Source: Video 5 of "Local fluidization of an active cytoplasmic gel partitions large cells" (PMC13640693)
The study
The authors prepare cycling Xenopus laevis egg extract without actin-disrupting drugs, so that cytoplasm goes through cell cycles in a dish without a cell cortex, and ask how cytoplasmic contents are organized around mitosis.

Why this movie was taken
It follows the chromosomal passenger complex (CPC, which contains Aurora B kinase) together with cytoskeleton and organelles in one field of actin-intact extract containing added sperm nuclei. The movie starts at metaphase. Four panels show the same field: top left, magenta, EB1-mApple (microtubule plus ends; also helps show centrosomes); top right, cyan, anti-INCENP-AF647 (CPC); bottom left, green, Lifeact-GFP (F-actin); bottom right, yellow, MitoView 405 (mitochondria). Live fluorescence imaging; the printed clock (h:min:s) runs from 0:00:00 to 0:28:39, and the file has 10 frames. Scale bar 200 µm.

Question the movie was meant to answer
Where is the CPC over time as the extract leaves mitosis, and how does its distribution compare with those of microtubules, F-actin and mitochondria?

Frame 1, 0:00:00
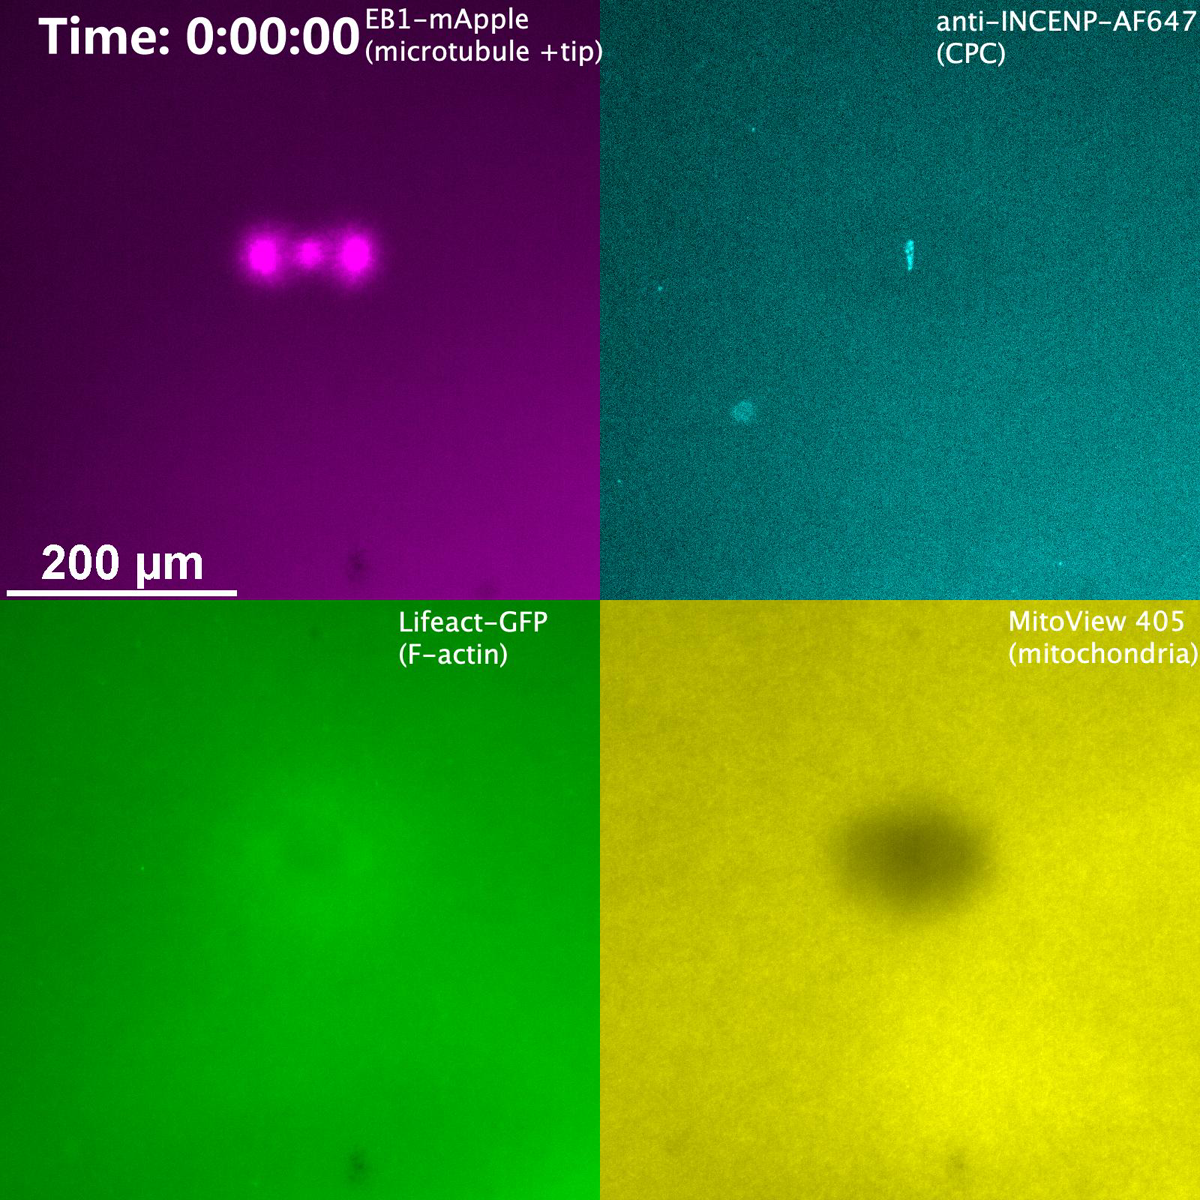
This is undiluted frog egg cytoplasm cycling in a dish: cyclin B–Cdk1 activity drives it into mitosis, and the anaphase-promoting complex then destroys cyclin to let it out. Added sperm supply chromosomes and centrioles, so spindles and asters form, but there is no cortex to furrow. In intact embryos, the CPC sits on centromeres until anaphase, then moves to the central spindle and to the boundary where microtubules from opposite asters meet, where it helps position cytokinesis. Because actin is intact here, the movie can test whether cytoplasm alone sets up that boundary, and how F-actin and mitochondria are arranged around it.

The extract is now in mitosis with one bipolar spindle. EB1 concentrates at two poles about 80 µm apart, with a smaller focus midway, probably spindle plus ends near the chromosomes. INCENP forms a single narrow bar, roughly 25 µm long, across the spindle axis at that midpoint, as expected for CPC on a metaphase plate; with no DNA marker, very early anaphase is not excluded. Mitochondria are depleted from an oval about 130 µm wide, larger than the bright EB1 structure. F-actin is only faintly enriched in a diffuse halo around the spindle, with a slightly weaker centre.

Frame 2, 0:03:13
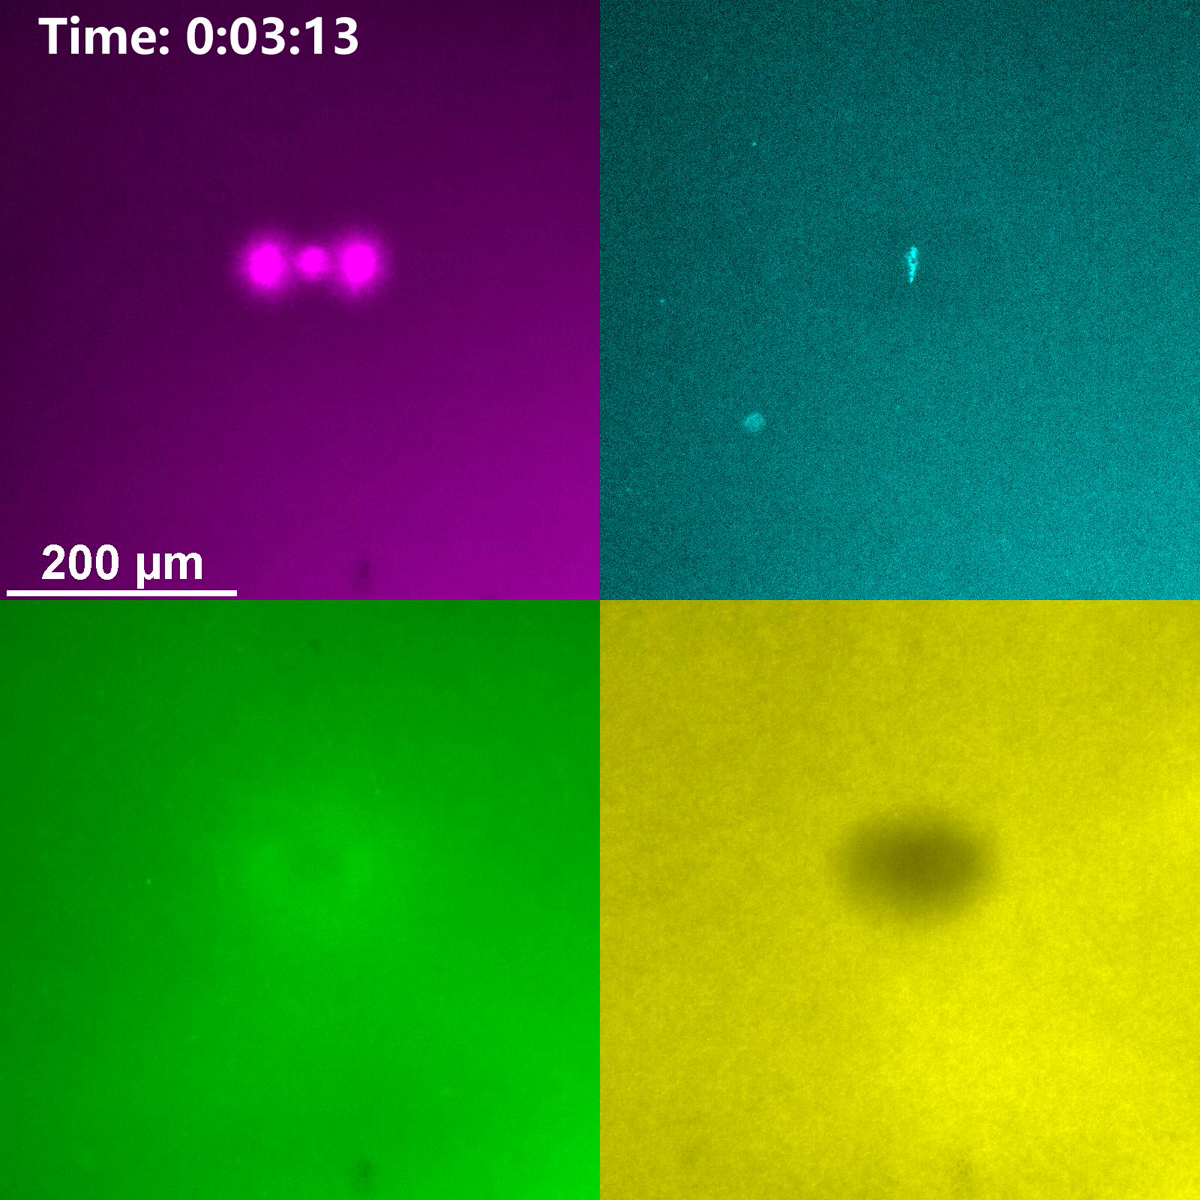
The spindle is keeping its overall architecture while more microtubule plus ends gather, or grow, at its middle. The central EB1 focus is now larger and brighter, and the polar EB1 clouds have spread slightly. This probably reflects more nucleation or more persistent growth as Cdk1 activity begins to fall, but further assembly within metaphase would also fit. The poles remain about 80 µm apart, so there is no sign of spindle elongation, and no large interphase asters have grown out.

CPC still forms a single bar across the spindle equator, slightly longer and more granular, at about 30 µm, and it coincides with the central EB1 focus. That does not settle the stage: INCENP could be on aligned centromeres or already on an early central spindle, since it normally leaves the chromosomes at anaphase. The weak F-actin halo persists. The mitochondria-poor zone keeps its length along the spindle but narrows across it, by roughly 10%, and becomes slightly less empty. Mitochondria are probably starting to move in from the sides, although a small focus change could contribute to so slight a shift.

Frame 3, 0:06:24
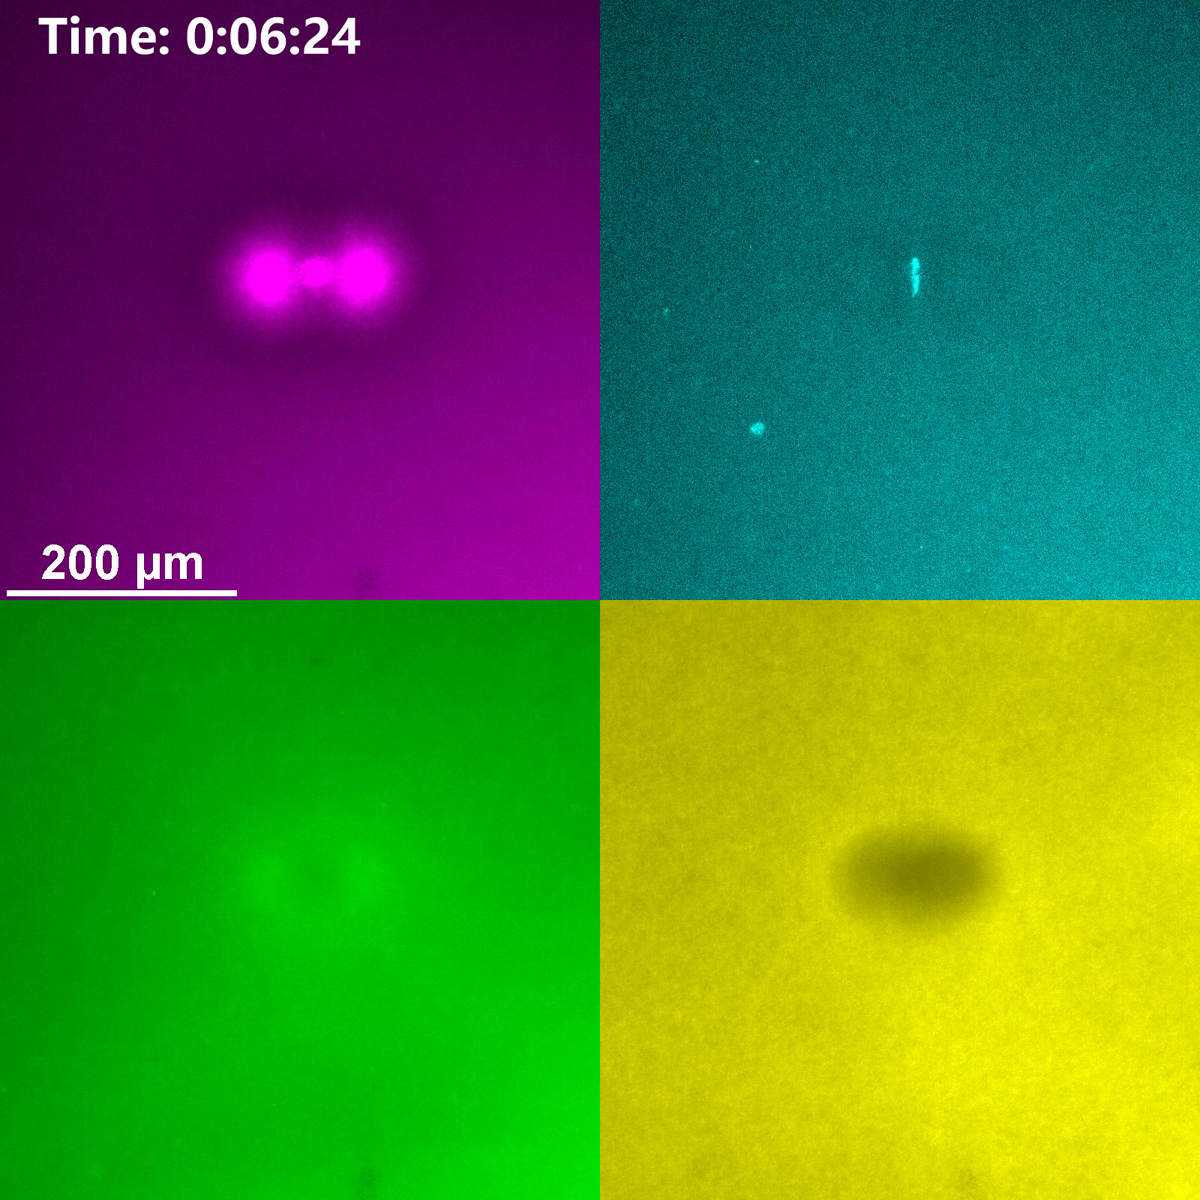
The microtubule asters are starting to expand from the spindle poles, suggesting that the extract is leaving metaphase. The EB1 clouds have spread along and across the spindle axis, from about 140 to 170 µm end to end, while the poles remain roughly 80 µm apart. This is therefore mainly aster growth rather than spindle elongation, probably because falling Cdk1 activity lets plus ends grow longer before catastrophe. A faint dark rim in EB1 around the asters could reflect local depletion of the soluble pool by binding to new plus ends.

CPC stays behind as one bar at the midplane, now smoother and about 35 µm long. No separating INCENP bars are visible, so it is not travelling with segregating chromatids, but transfer from centromeres to midzone microtubules remains unproven.

F-actin is now slightly enriched near each pole, with a weaker gap between. The mitochondria-poor zone keeps narrowing across the spindle, another 10% or so, while its length has not changed although EB1 now reaches its ends. Mitochondria therefore seem to close in at the flanks first, and large-scale organelle redistribution lags behind aster growth.

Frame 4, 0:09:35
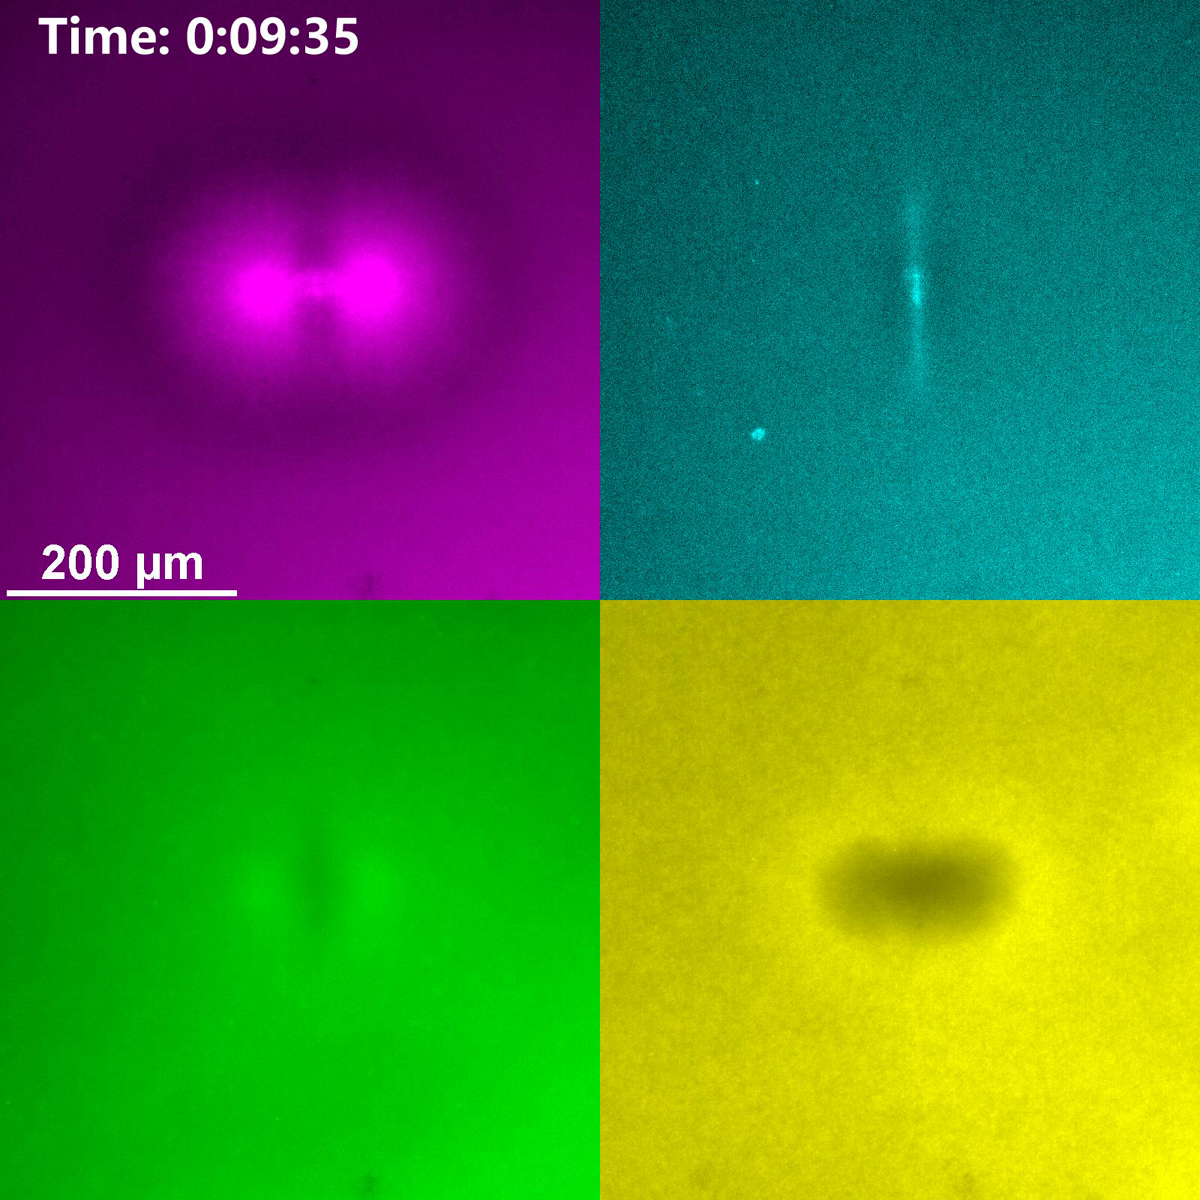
The extract is now clearly leaving mitosis, and the two asters have met and built a CPC-coated boundary between them. EB1 clouds have expanded from about 170 to 260 µm end to end, with each outer front advancing roughly 14 µm/min. The poles have separated to about 95 µm, so spindle elongation contributes only a small part.

CPC has spread from the midzone into a thin, fainter line about 170 µm long, with the brighter original bar at its centre. The line lies in the EB1-poor gap between the asters. In other Xenopus extract work, CPC and Kif20A gather on antiparallel bundles where asters meet, and plus-end growth is locally suppressed; that probably explains both signals here. The line extends far beyond the chromosomes' original plate, so chromatin alone cannot be positioning it.

F-actin is depleted along the same midplane and enriched near the poles, with no furrow-like band. The mitochondria-poor zone has lengthened to about 170 µm and gained a faint mitochondria-rich rim, possibly from early inward transport or displacement by the asters.

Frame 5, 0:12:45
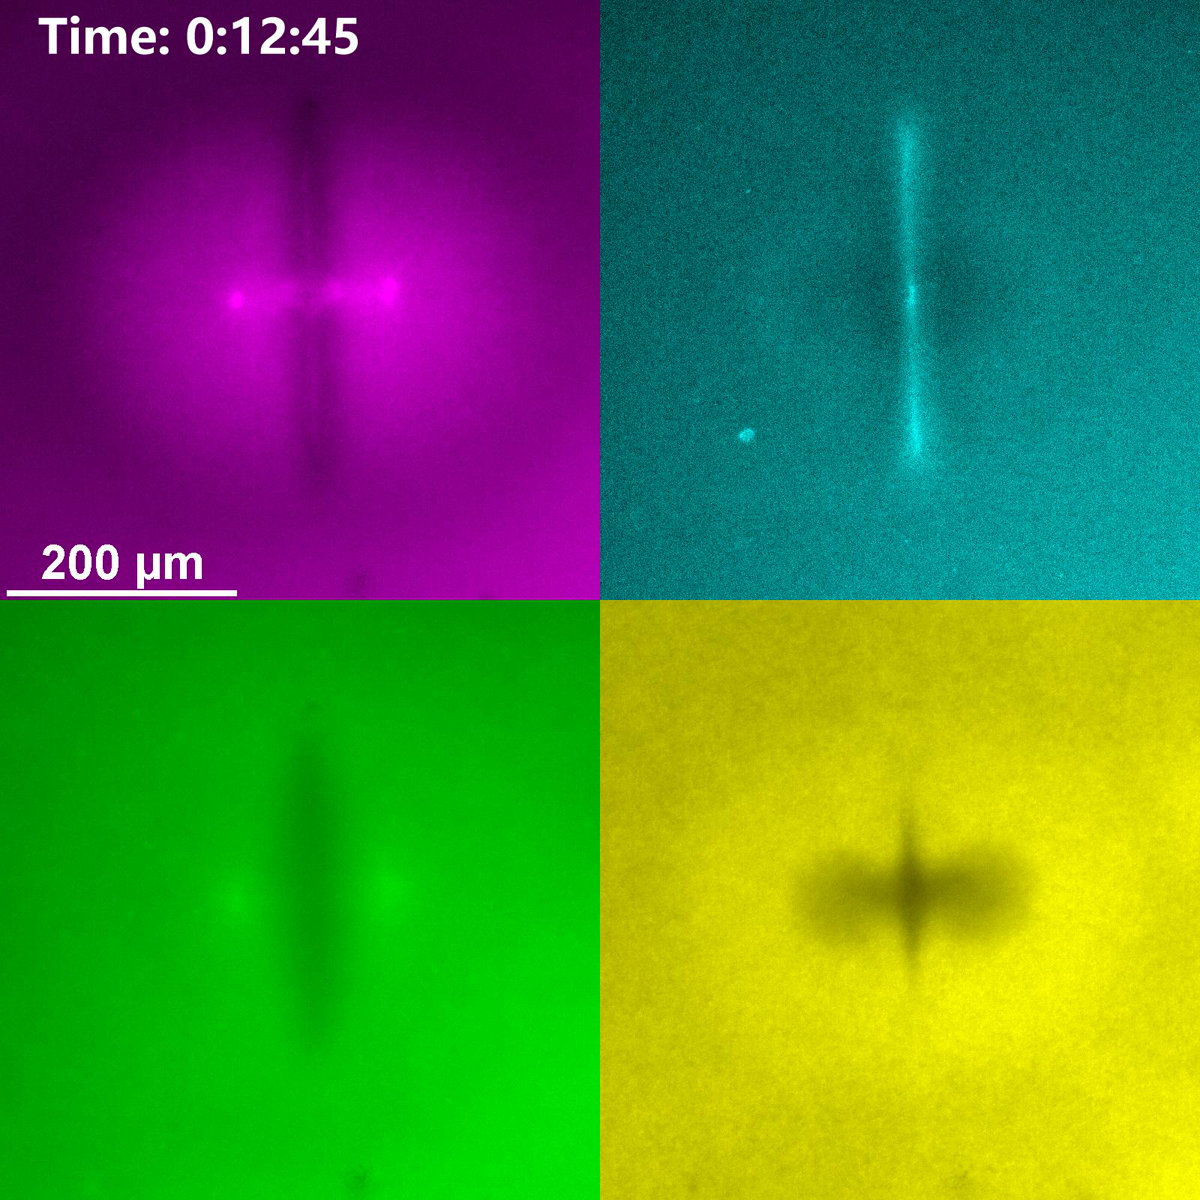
The boundary between the asters is lengthening with them and now partitions actin and mitochondria as well. EB1 clouds have expanded from about 260 to 375 µm end to end, and the centrosomes have separated to about 130 µm, so poles now move apart substantially, probably pulled by dynein acting along the asters. Each polar EB1 focus is now elongated across the spindle axis, and one resolves into two about 16 µm apart, so the centrosomes are beginning to split.

CPC has extended from 170 to about 310 µm. The shrunken midzone spot and both distal stretches are bright, while the arms between are about half as bright, so CPC is recruited both at the spindle remnant and where the asters have recently met. EB1 still bridges the gap along the spindle axis, and a faint EB1 line runs within the gap, consistent with a few plus ends in antiparallel bundles.

F-actin depletion has grown into a lens about 280 µm long, wider than the CPC line and widest at its oldest part. Other Xenopus work shows CPC-positive zones disassemble F-actin locally [PMC7759381], which fits but is untested here. Mitochondria have cleared from a shorter midplane strip, about 165 µm, so their clearance lags behind CPC recruitment.

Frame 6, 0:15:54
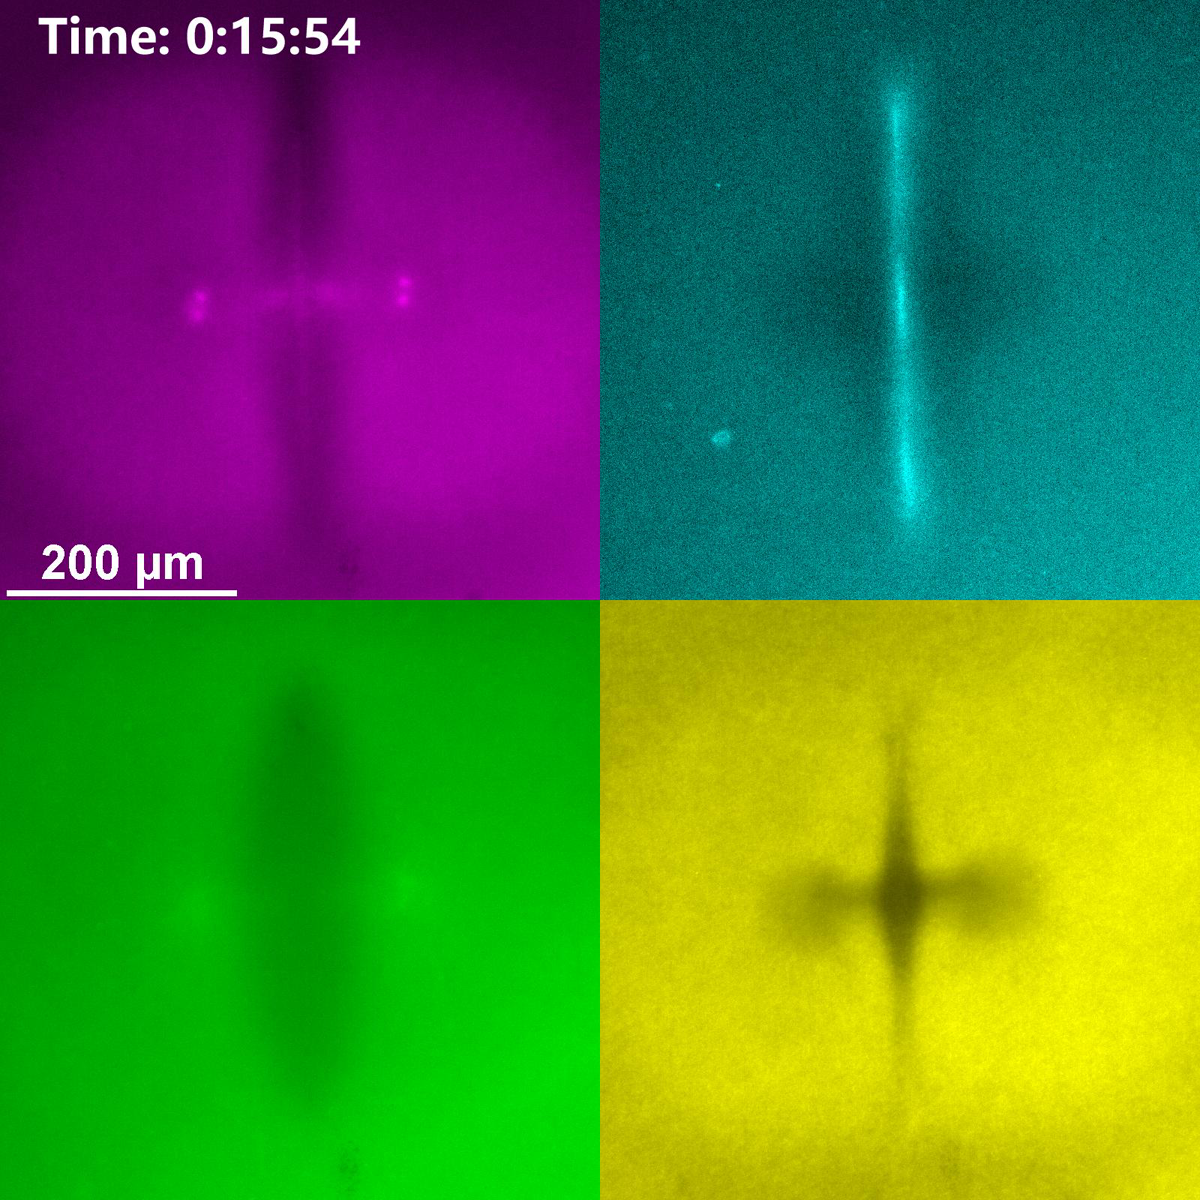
The two asters are pulling apart as bodies of cytoplasm, and both centrosomes have now clearly resolved into pairs for the next cycle. Two EB1 foci about 15 µm apart mark each pole, both pairs lying roughly perpendicular to the old spindle axis, and the poles have separated from 130 to about 180 µm, roughly 7–8 µm/min each.

CPC has lengthened from 310 to about 385 µm and brightened again over its central stretch, so recruitment continues at older parts of the boundary as well as at its growing ends. It stays narrow while the EB1-poor gap widens to roughly 60 µm, crossed only by the EB1 bridge along the old spindle axis, and F-actin depletion roughly doubles in width to about 100 µm. Direct disassembly at the CPC line alone would not obviously reach that far; a diffusible signal or actomyosin pulling outward probably contributes. Other extract work finds that dynein and actomyosin move asters, F-actin and organelles together [PMC7759381].

Mitochondria have now cleared from about 330 µm of midplane, widest at its centre, nearly catching up with CPC. The clearings near the poles keep their depth but travel outward behind the centrosomes, and mitochondria partly refill the space between each clearing and the midplane strip.

